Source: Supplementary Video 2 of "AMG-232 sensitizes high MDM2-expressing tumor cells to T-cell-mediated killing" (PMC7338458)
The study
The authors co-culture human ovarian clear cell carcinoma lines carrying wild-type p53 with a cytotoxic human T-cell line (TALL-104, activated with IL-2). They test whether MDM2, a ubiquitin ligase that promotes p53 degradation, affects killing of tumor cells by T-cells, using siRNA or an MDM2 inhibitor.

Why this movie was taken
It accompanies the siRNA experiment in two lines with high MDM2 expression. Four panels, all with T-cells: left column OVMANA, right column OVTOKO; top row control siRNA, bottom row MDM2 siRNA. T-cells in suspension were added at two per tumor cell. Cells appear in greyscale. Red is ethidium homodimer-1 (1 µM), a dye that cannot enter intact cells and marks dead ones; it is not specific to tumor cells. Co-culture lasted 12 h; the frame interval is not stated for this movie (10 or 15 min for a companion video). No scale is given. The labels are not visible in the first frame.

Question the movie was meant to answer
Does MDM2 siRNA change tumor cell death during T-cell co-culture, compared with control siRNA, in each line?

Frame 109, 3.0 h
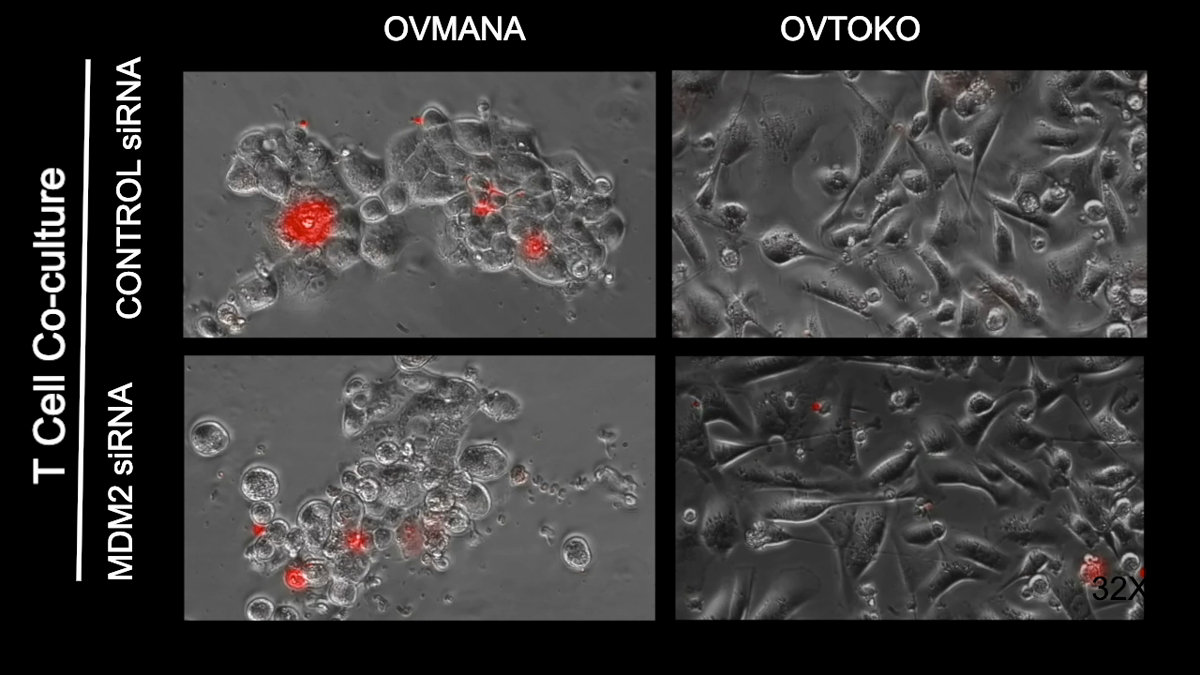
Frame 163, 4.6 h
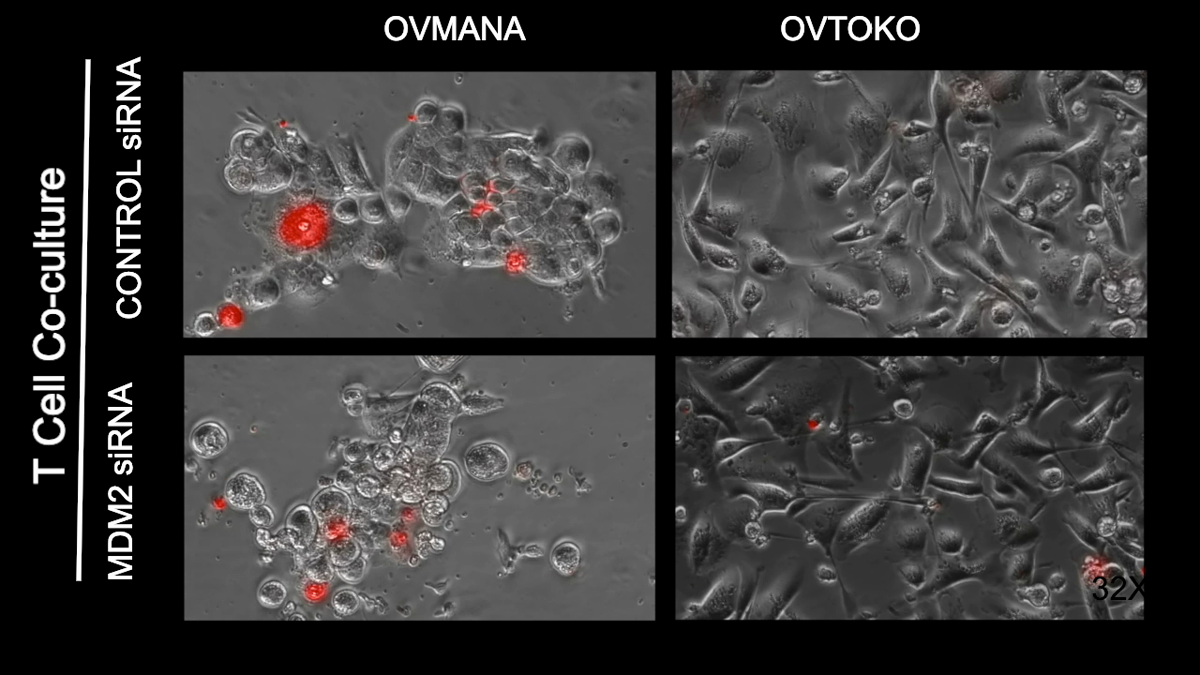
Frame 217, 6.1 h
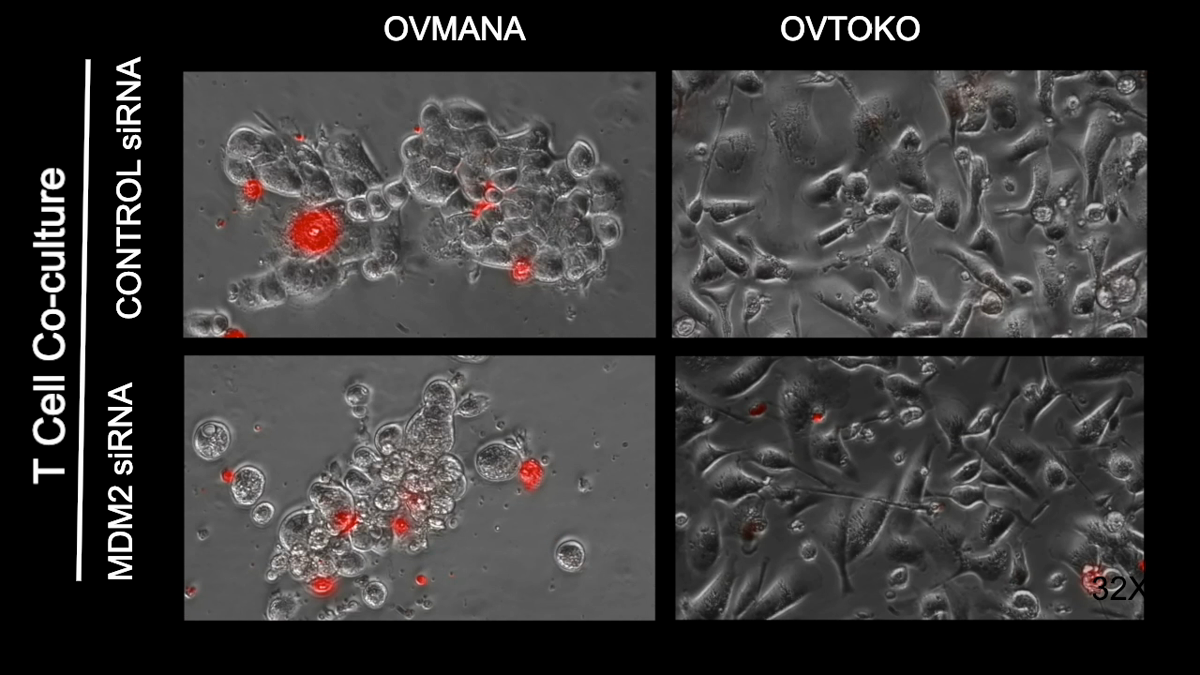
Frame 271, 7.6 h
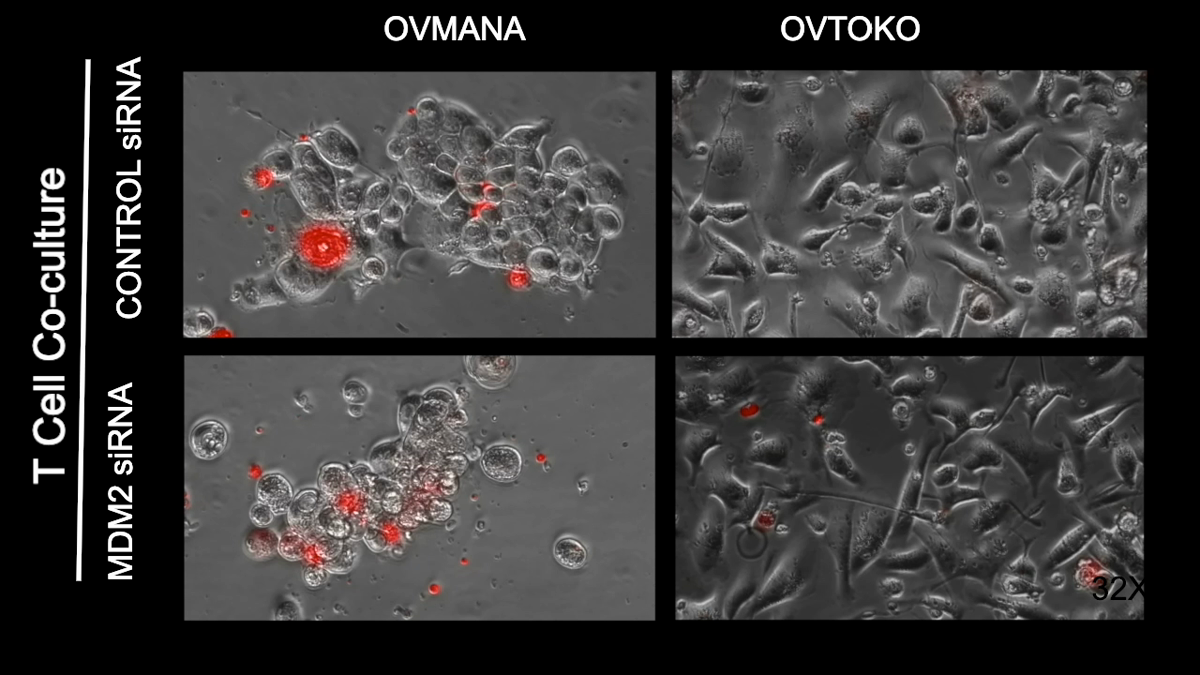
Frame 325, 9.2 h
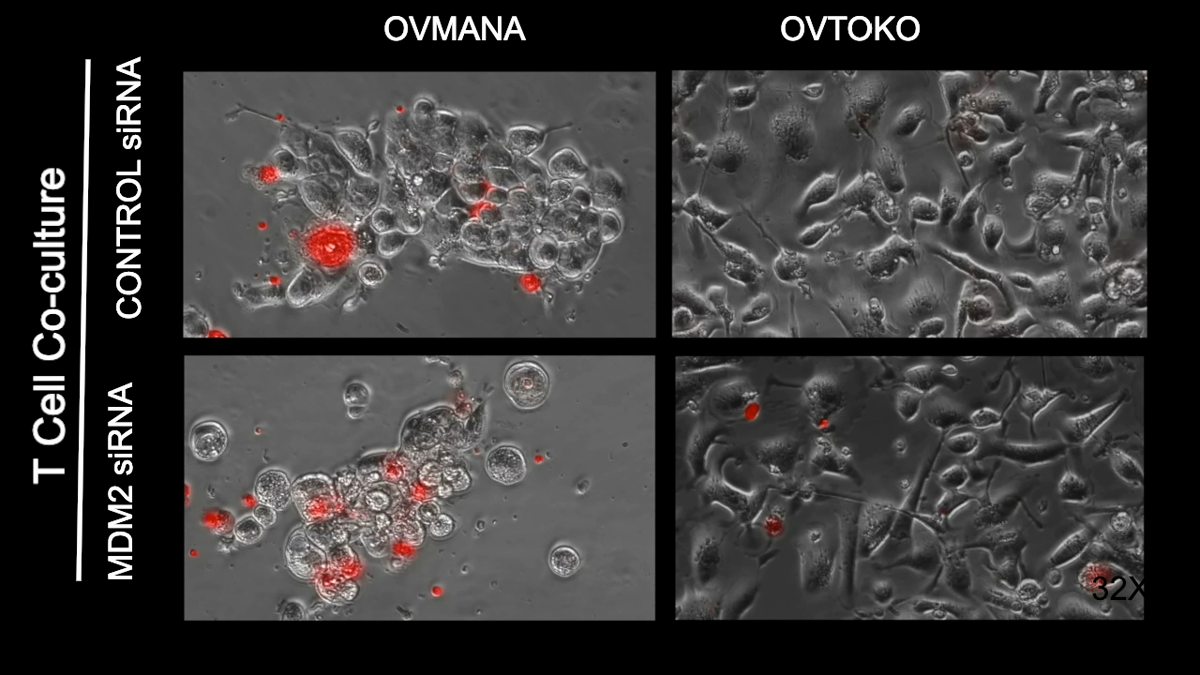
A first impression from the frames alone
Membrane failure stays inside the crowded island while isolated cells survive. Seen: dye-positive sites start in the island (about 2-3 h), multiply and form a nearly continuous zone by 11.7 h, while several large round cells outside it still exclude ethidium homodimer-1. Isolated cells are fully accessible to T-cells and slender, probable T-cells touch some of them, so simple access to killers would predict the opposite. Inference: contact with dying neighbours, locally accumulating cytotoxic hits, or uneven knockdown could make death cooperative or local. The isolated cells may also differ in kind (very large, vacuolated).

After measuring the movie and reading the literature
Tumour cells die in a clump; loners uncertain
In one small field of tumour cells attacked by T-cells, cells that could be followed took up dead-cell dye while touching a crowded clump, and the two cells that stayed apart throughout survived, but two cells are too few to show that being apart protects.

The deciding tests cannot be run here: there is no MDM2-siRNA movie without T-cells, no T-cell label, no single-cell MDM2, and one field. The cause of the pattern is therefore open.

What is seen: dead-cell dye increases in the crowded OVMANA island after MDM2 siRNA. Red area rises about fivefold and the island's red fraction from 0.02 to about 0.13. Red merges in the left-centre, not the whole island. Only two whole cells were tracked as separate throughout, and 2 of 2 stay free of lasting whole-cell dye. No followed cell clearly began dye uptake while free. One cell that ends up outside and red was already dimly red in contact with the island. One red body drifted in with unseen origin, and a free cell with a small red spot is ambiguous.

What is wrong: red patches are present from the first images, and cells change groups. The large right-hand survivor belonged to the island until about frame 145-157; another survivor left at about frame 325-337. 'Isolated cells survive' thus shrinks to two cells.

Is it more than chance? By-eye counts give Fisher p of 0.10-0.53, which neither establishes nor excludes a difference. Spatial clustering of new red near old red is significant at short range, p=0.004 before and 0.0009 after removing debris. Most of those sites lie less than one cell away, where a growing patch and a dying neighbour look alike. Beyond 25 px it is not significant (p=0.15; cleaned p=0.23), but power for partial neighbour effects is only 0.18-0.75. Cooperative death remains possible.

Two clear control-panel deaths also involve cells touching others, so contact is not specific to MDM2 loss. The other three movies lack this line and treatment.

The reader's accessibility argument is weak: probable T-cells touch the tracked cells only intermittently, and T-cells inside the island cannot be counted. That several hits may be needed is known (PMC8410835), as is cooperation of T-cells on tumour clumps (PMC9166723).

The source paper reports the overall increase in death but no spatial analysis. Fig. 1c shows scattered dead cells in a dense layer; Fig. 2c shows dead cells both in and apart from clumps after the inhibitor. My best reading, about 50%, is ordinary killing sampled where most cells are; what is left as new rests on two cells.

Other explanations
Percentages overlap; causes can act together.
1) Cooperative or neighbour-driven death (about 20%). FOR: new in-island red lies nearer old red than random: n=12, p=0.004. After removing the drifting body and debris, gap 8 px gives n=12, p=0.0009; gap 12 px n=8, p=0.016; 60 px minimum area gives p<0.001 at both gaps (n=9 and 5). AGAINST: most of these are 9-15 px away, under one cell diameter, so spreading, reshaping or moving of an existing patch cannot be separated from a neighbour dying; local motion is median 1.4, 95th percentile 6 px per image, too small to explain all by drift. With a 25 px gap, n=6, p=0.15, cleaned n=4, p=0.23. That null is weak: power is 1.0 for strict contagion but 0.18, 0.49 and 0.75 if 25, 50 or 75% of deaths are neighbour deaths (n=6), and a 25 px gap discards touching cells.
2) Accumulated hits by T-cells held in the island (about 30%). FOR: additive cytotoxicity is known (PMC8410835). Untested: T-cells inside the clump cannot be counted.
3) Survivors differ in kind (about 25%). FOR: A and the upper-right cell are large and vacuolated. AGAINST: D and the lower-left survivor are smaller and ordinary looking.
4) Uneven knockdown (about 15%): untested.
5) Knockdown or transfection death without T-cells: untested in movies; Fig. 1c tumour-only image shows few red cells, against it as the main cause.
6) Display artefact for the red rise (about 5%): red follows individual bodies and the control panel does not brighten, but saturation and out-of-focus layers enlarge the merged zone.

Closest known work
Nearest: PMC8410835 (opened by passages): sublethal hits from several T-cells add up; death follows local T-cell density. Same: death can be local where contacts are frequent. Differs: labelled T-cells, damage reporters, melanoma and fibroblast targets, no MDM2, no island-versus-isolated comparison found in the passages read.
PMC9166723 (opened by passages): T-cells accumulate with positive feedback and kill B16 spheroids cooperatively. Differs: many spheroids, no isolated-cell comparison in the passages read, no MDM2.
PMC5225319 (opened by passages): model of killing against cell densities and dimensionality. Differs: simulation.
PMC7793284 (abstract only): death more likely after more contacts.
PMC10739852 and PMC13455339 (abstracts only): giant cells under drug treatment, not T-cells.
PMC7338458 (source, opened): overall MDM2 effect only.
Left as new: at most the suggestion, from 2 always-separate survivors, that OVMANA cells apart from an MDM2-depleted clump escape. Six searches did not find that comparison, which is not proof of absence.

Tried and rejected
Withdrawn from my first version: (a) that a detached cell died outside the island, since its dye began in contact; (b) that debris explained the clustering, since the near-distance result survives its removal; (c) 'not real' and 'not supported', since the null tests are underpowered; (d) that loosely spaced TOV-21G cells show isolation is not protective: single-cell movies give 1 of 1 TOV-21G red and 0 of 1 OVTOKO in movie 1C and 1 labelled tumour cell red in movie 1A, other lines without MDM2 siRNA, so not a test of this claim.
Kept as description only: area fractions. In the control panel the non-island fraction late is 0.11-0.22 against about 0.05 in the island, but its mask is small and includes debris.
Rejected: 431 frames as independent samples. Not attempted: automatic T-cell contact counts (unlabelled). Size-filtered 25 px results (p 0.05, n=2, one being the drifting body) are too few to use; cleaned n=1.

